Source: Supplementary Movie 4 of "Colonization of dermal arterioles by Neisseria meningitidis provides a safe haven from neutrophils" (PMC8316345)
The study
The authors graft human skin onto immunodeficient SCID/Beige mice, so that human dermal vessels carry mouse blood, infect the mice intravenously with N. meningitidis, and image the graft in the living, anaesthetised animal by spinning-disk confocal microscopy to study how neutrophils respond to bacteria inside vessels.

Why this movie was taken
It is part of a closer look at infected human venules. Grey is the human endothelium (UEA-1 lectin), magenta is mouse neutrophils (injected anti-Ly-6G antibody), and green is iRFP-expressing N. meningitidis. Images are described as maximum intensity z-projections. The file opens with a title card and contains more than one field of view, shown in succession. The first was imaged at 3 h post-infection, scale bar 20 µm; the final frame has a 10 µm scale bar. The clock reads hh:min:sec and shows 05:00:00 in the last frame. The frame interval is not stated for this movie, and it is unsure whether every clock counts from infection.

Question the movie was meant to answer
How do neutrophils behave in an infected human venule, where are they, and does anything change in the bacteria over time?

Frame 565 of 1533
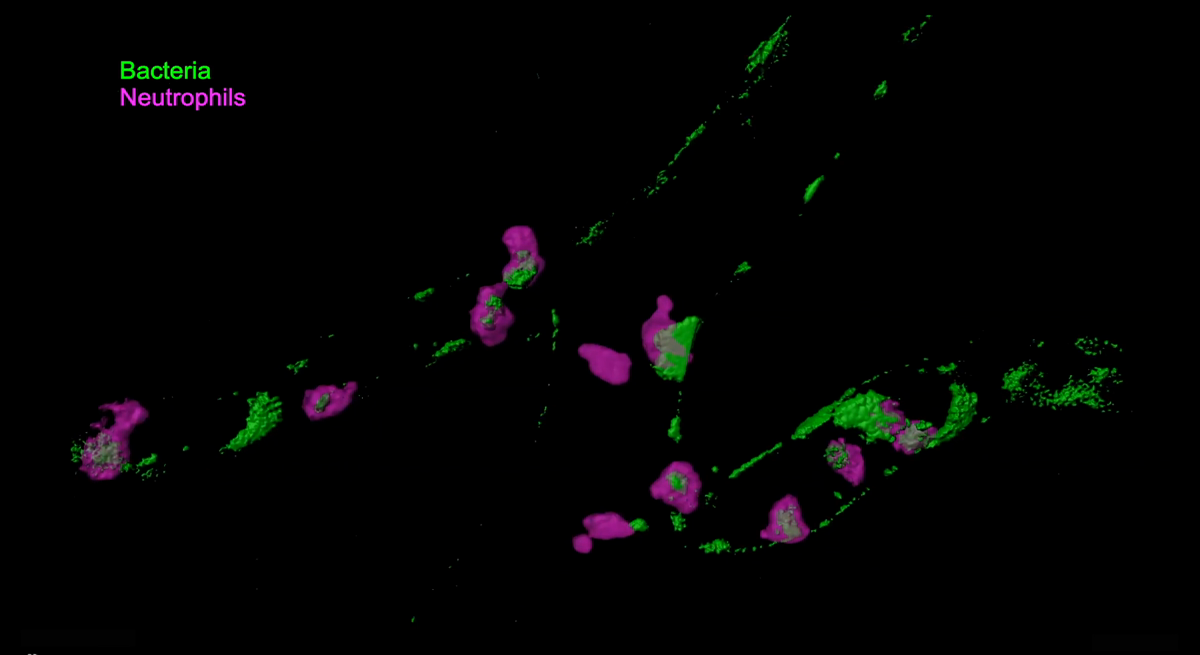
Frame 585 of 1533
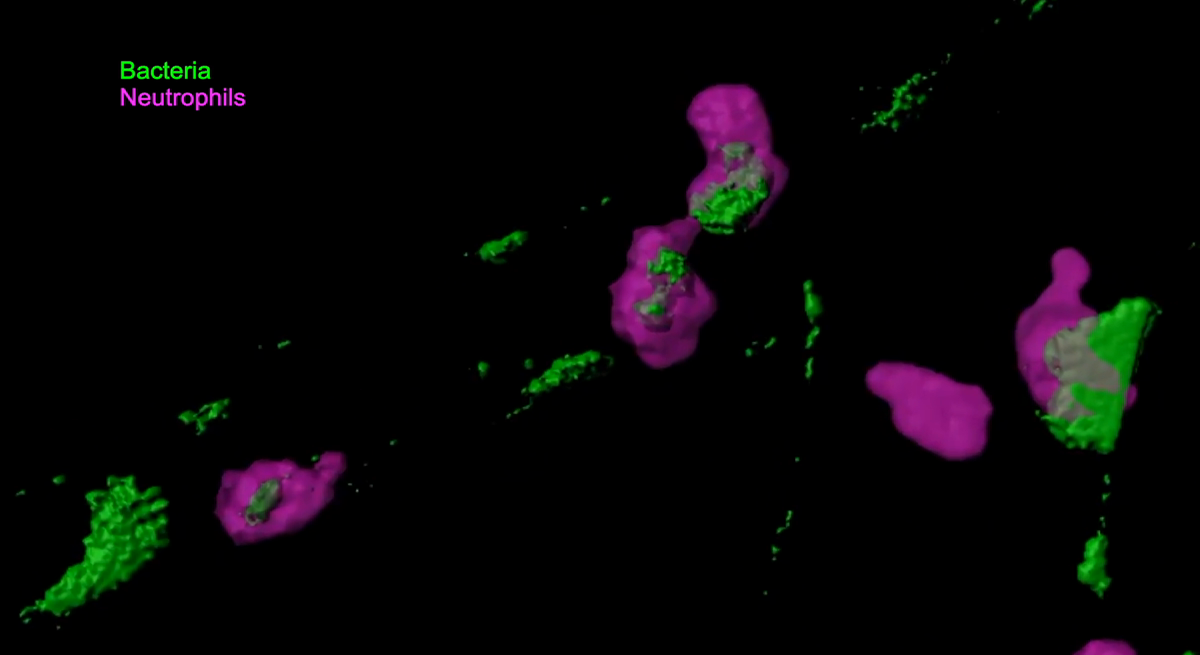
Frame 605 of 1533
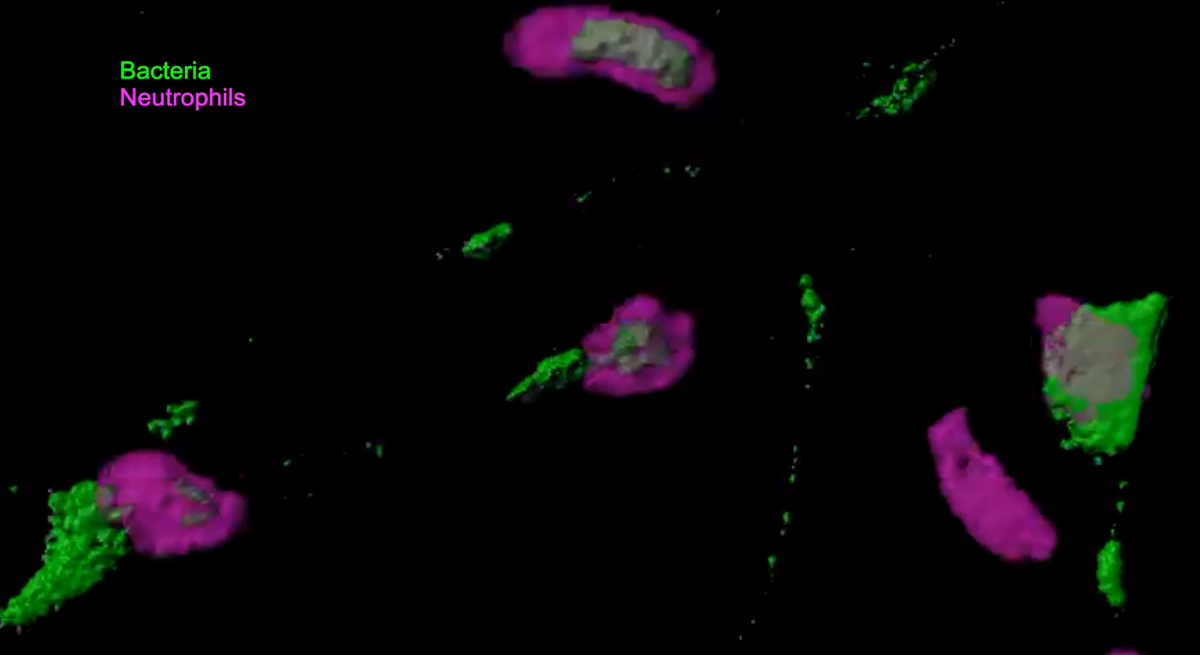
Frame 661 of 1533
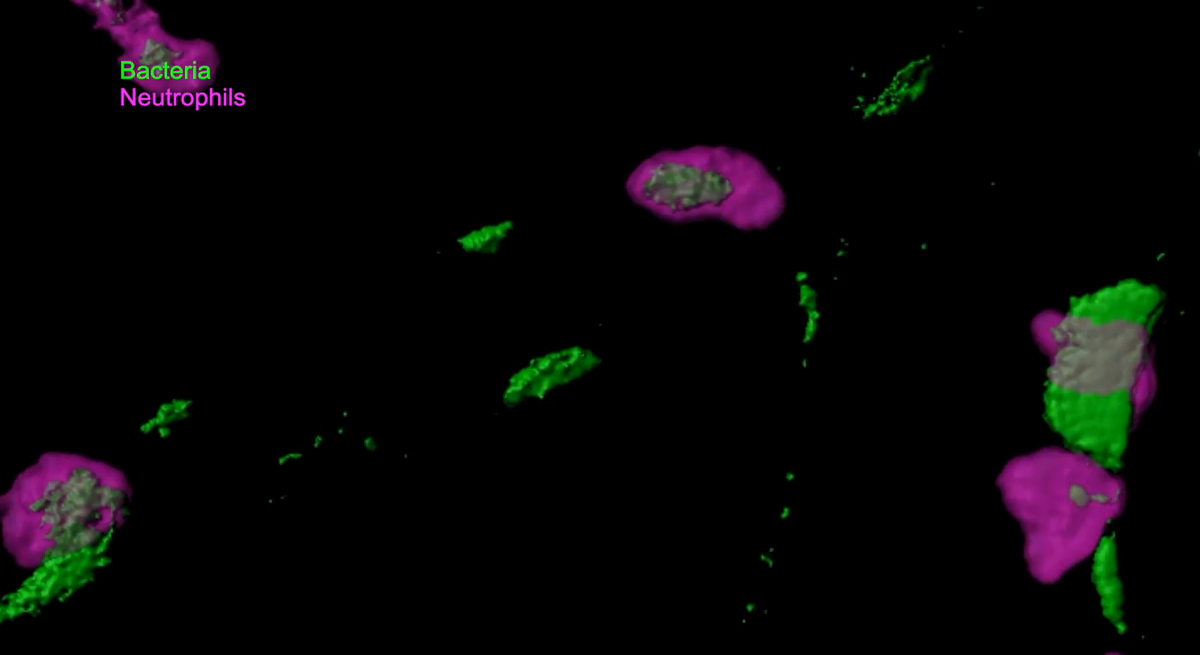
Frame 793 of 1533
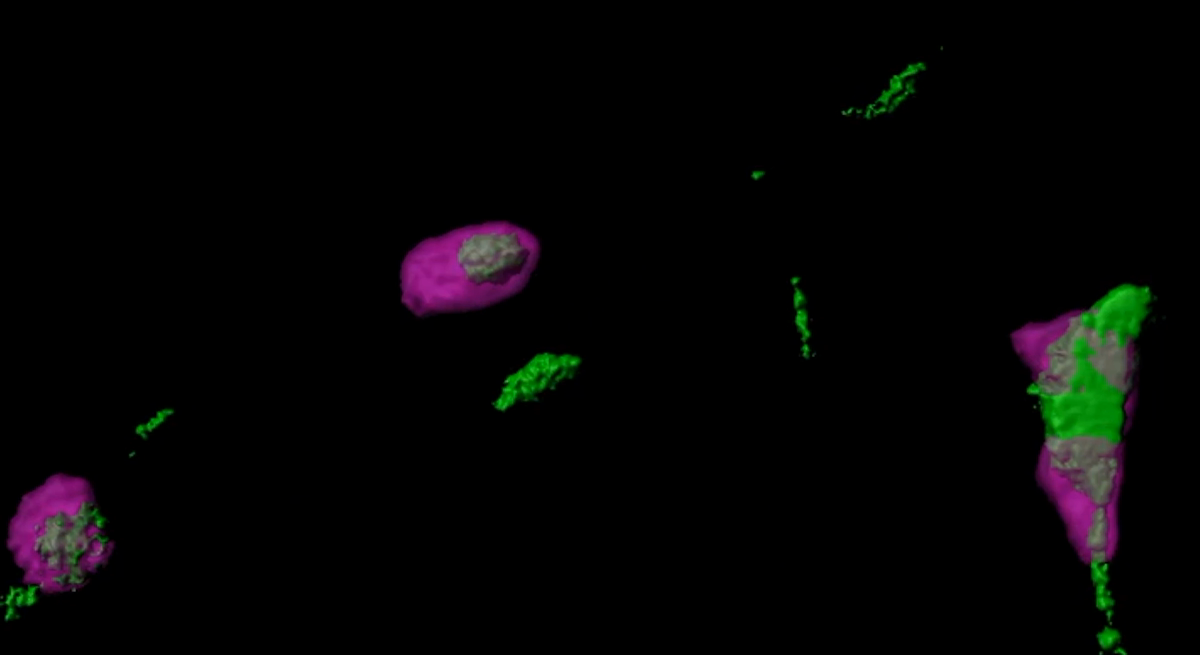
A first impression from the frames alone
Apparently covered bacteria in the junction aggregate become exposed again, suggesting gripping or repeated attempts rather than completed phagocytosis. Seen: the middle of the aggregate is dimmed beneath the Ly-6G surface at 661–677, but at 716 almost the whole aggregate is exposed. By 756–793 the middle is exposed and the dimmed regions lie above and below it. The aggregate stays in place throughout. A phagosome should not return its content to the outside this way. Inference: the neutrophil may wrap, release and re-wrap an aggregate that is too large or too firmly attached (frustrated phagocytosis), with the second neutrophil taking over the lower part. It also warns that dimming in the rendering is not proof of internalisation.

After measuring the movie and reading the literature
Neutrophil partly covers a large meningococcal clump
In one movie, one neutrophil stayed on a bacterial clump about 17 micrometres across for about 20 minutes and never hid more than about half of it from view; the bacteria that seemed to reappear are not evidence that swallowed bacteria were released.

The first reader saw bacteria in a junction aggregate go dim under a neutrophil and brighten again, and proposed that the cell wraps, lets go and re-wraps a clump too large to swallow. The decisive tests, raw z-stacks and an extracellular-bacteria label, cannot be run here, so the cause stays open.

What is seen concerns one neutrophil on one aggregate. In the rendering, the dimmed fraction of the upper-middle belt falls from 0.98 at frame 661 to 0.48 at 706-745, then returns irregularly to 0.57-0.76. In 20 of 20 time points at most about half of the upper aggregate is covered from the camera side. The bright band at the end was never covered by more than 0.22, and the dim area beneath it belongs to a second neutrophil. So nothing was shown to be enclosed and then returned.

The raw projections match the rendering in 20 of 20 time points. Where bacteria look exposed, Ly-6G is still 133-160, against 13-52 on bacteria away from neutrophils. Ly-6G of this cell drops by at least 28% while a stationary neutrophil does not dim. A cell thinning or moving behind the bacteria would give this. True withdrawal would also lower Ly-6G, and haze raises the signal in belts that were always green (90-146), so the depth reading is likely, not proven.

A corrected control weakens my first statement. Bacteria carried by one crawling neutrophil are 0.93-1.00 dimmed in 11 of 12 time points but 0.72 in one; a second carrier is 0.98-1.00 in 5 of 5; yet carried bacteria were only 0.47-0.89 dimmed in several cases at the first two time points. Dimming is therefore a fair but imperfect sign, which supports the reader's warning. A second large aggregate with a neutrophil does not repeat the fall: its coverage rises.

The aggregate, about 17 µm in equivalent diameter, does not shrink. Unfinished uptake within about 20 minutes is supported for this one case. Repeated gripping is not: there is one dip and partial return.

The paper reports efficient uptake, and Fig. 5d crops this rendering to a small aggregate that is taken up. Supplementary legends and the peer-review page add nothing on this. Poor uptake of large aggregates by single neutrophils is known in vitro: a 15 µm aggregate has a 5-18% chance (PMC7568703). What remains is a single example of it in a venule.

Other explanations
1. Real withdrawal and renewed extension of the neutrophil surface (first reader), about 15%. For: Ly-6G falls in this cell and not in the stationary one; grey and Ly-6G change together (first differences rho 0.80). Against: 1 dip only; later values scatter by 0.06 SD; Ly-6G stays low (162-168) while grey partly returns. 'Repeated' is not supported.
2. Mainly a surface-threshold artefact, about 17%. For: ragged green islands at 706-745; grey follows Ly-6G brightness; carried cargo shows green at time points 0-1 and once at time point 10. Against: carried cargo otherwise 0.93-1.00.
3. Camera motion or bleaching, under 3%. Static patches drift similarly in raw and rendered views; stationary cell stable.
4. Completed phagocytosis then expulsion, under 2%. About half of the aggregate was never covered from the camera side.
5. Second neutrophil takes over the lower part: seen to cover a thin strand below and overlap the tip; a hand-over is untested.

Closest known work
PMC7568703 (opened, passages) is nearest: human PMNs in vitro, four species; about 5 µm aggregates consistently taken up, a 15 µm one has a 5-18% chance with a single PMN, and larger ones are attacked by several. Same: an aggregate of about 17 µm not taken up by one cell, a second cell arriving. Left as new: one example with meningococcus anchored to a human venule in vivo.
PMC5897098 (opened, passages): macrophages form stable, incompletely sealed phagosomes on Candida hyphae. Same: partial enclosure of an oversized target; differs in cell and target, and no actin cuff can be tested here.
PMC8316345 (source, opened): uptake of smaller adherent aggregates.
PMC12256248, PMC8053999 (openings only): neutrophil swarming on, and macrophage folding of, hyphae.

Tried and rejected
My own first cargo control was biased toward grey, because filled outlines dropped bacteria outside the cell; replaced by whole connected components. Channel crosstalk as the source of Ly-6G at green pixels (rejected). Camera rotation (no sign). Photobleaching. Time-point mismatch (rejected, 20/20). Aggregate shrinkage (not seen). Rendering colour as an internalisation readout (rejected). Left aggregate as a replicate: it does not repeat the fall, and its size is cut by the field edge late on. Searches for reversed or repeated neutrophil engulfment of aggregates found no closer case.

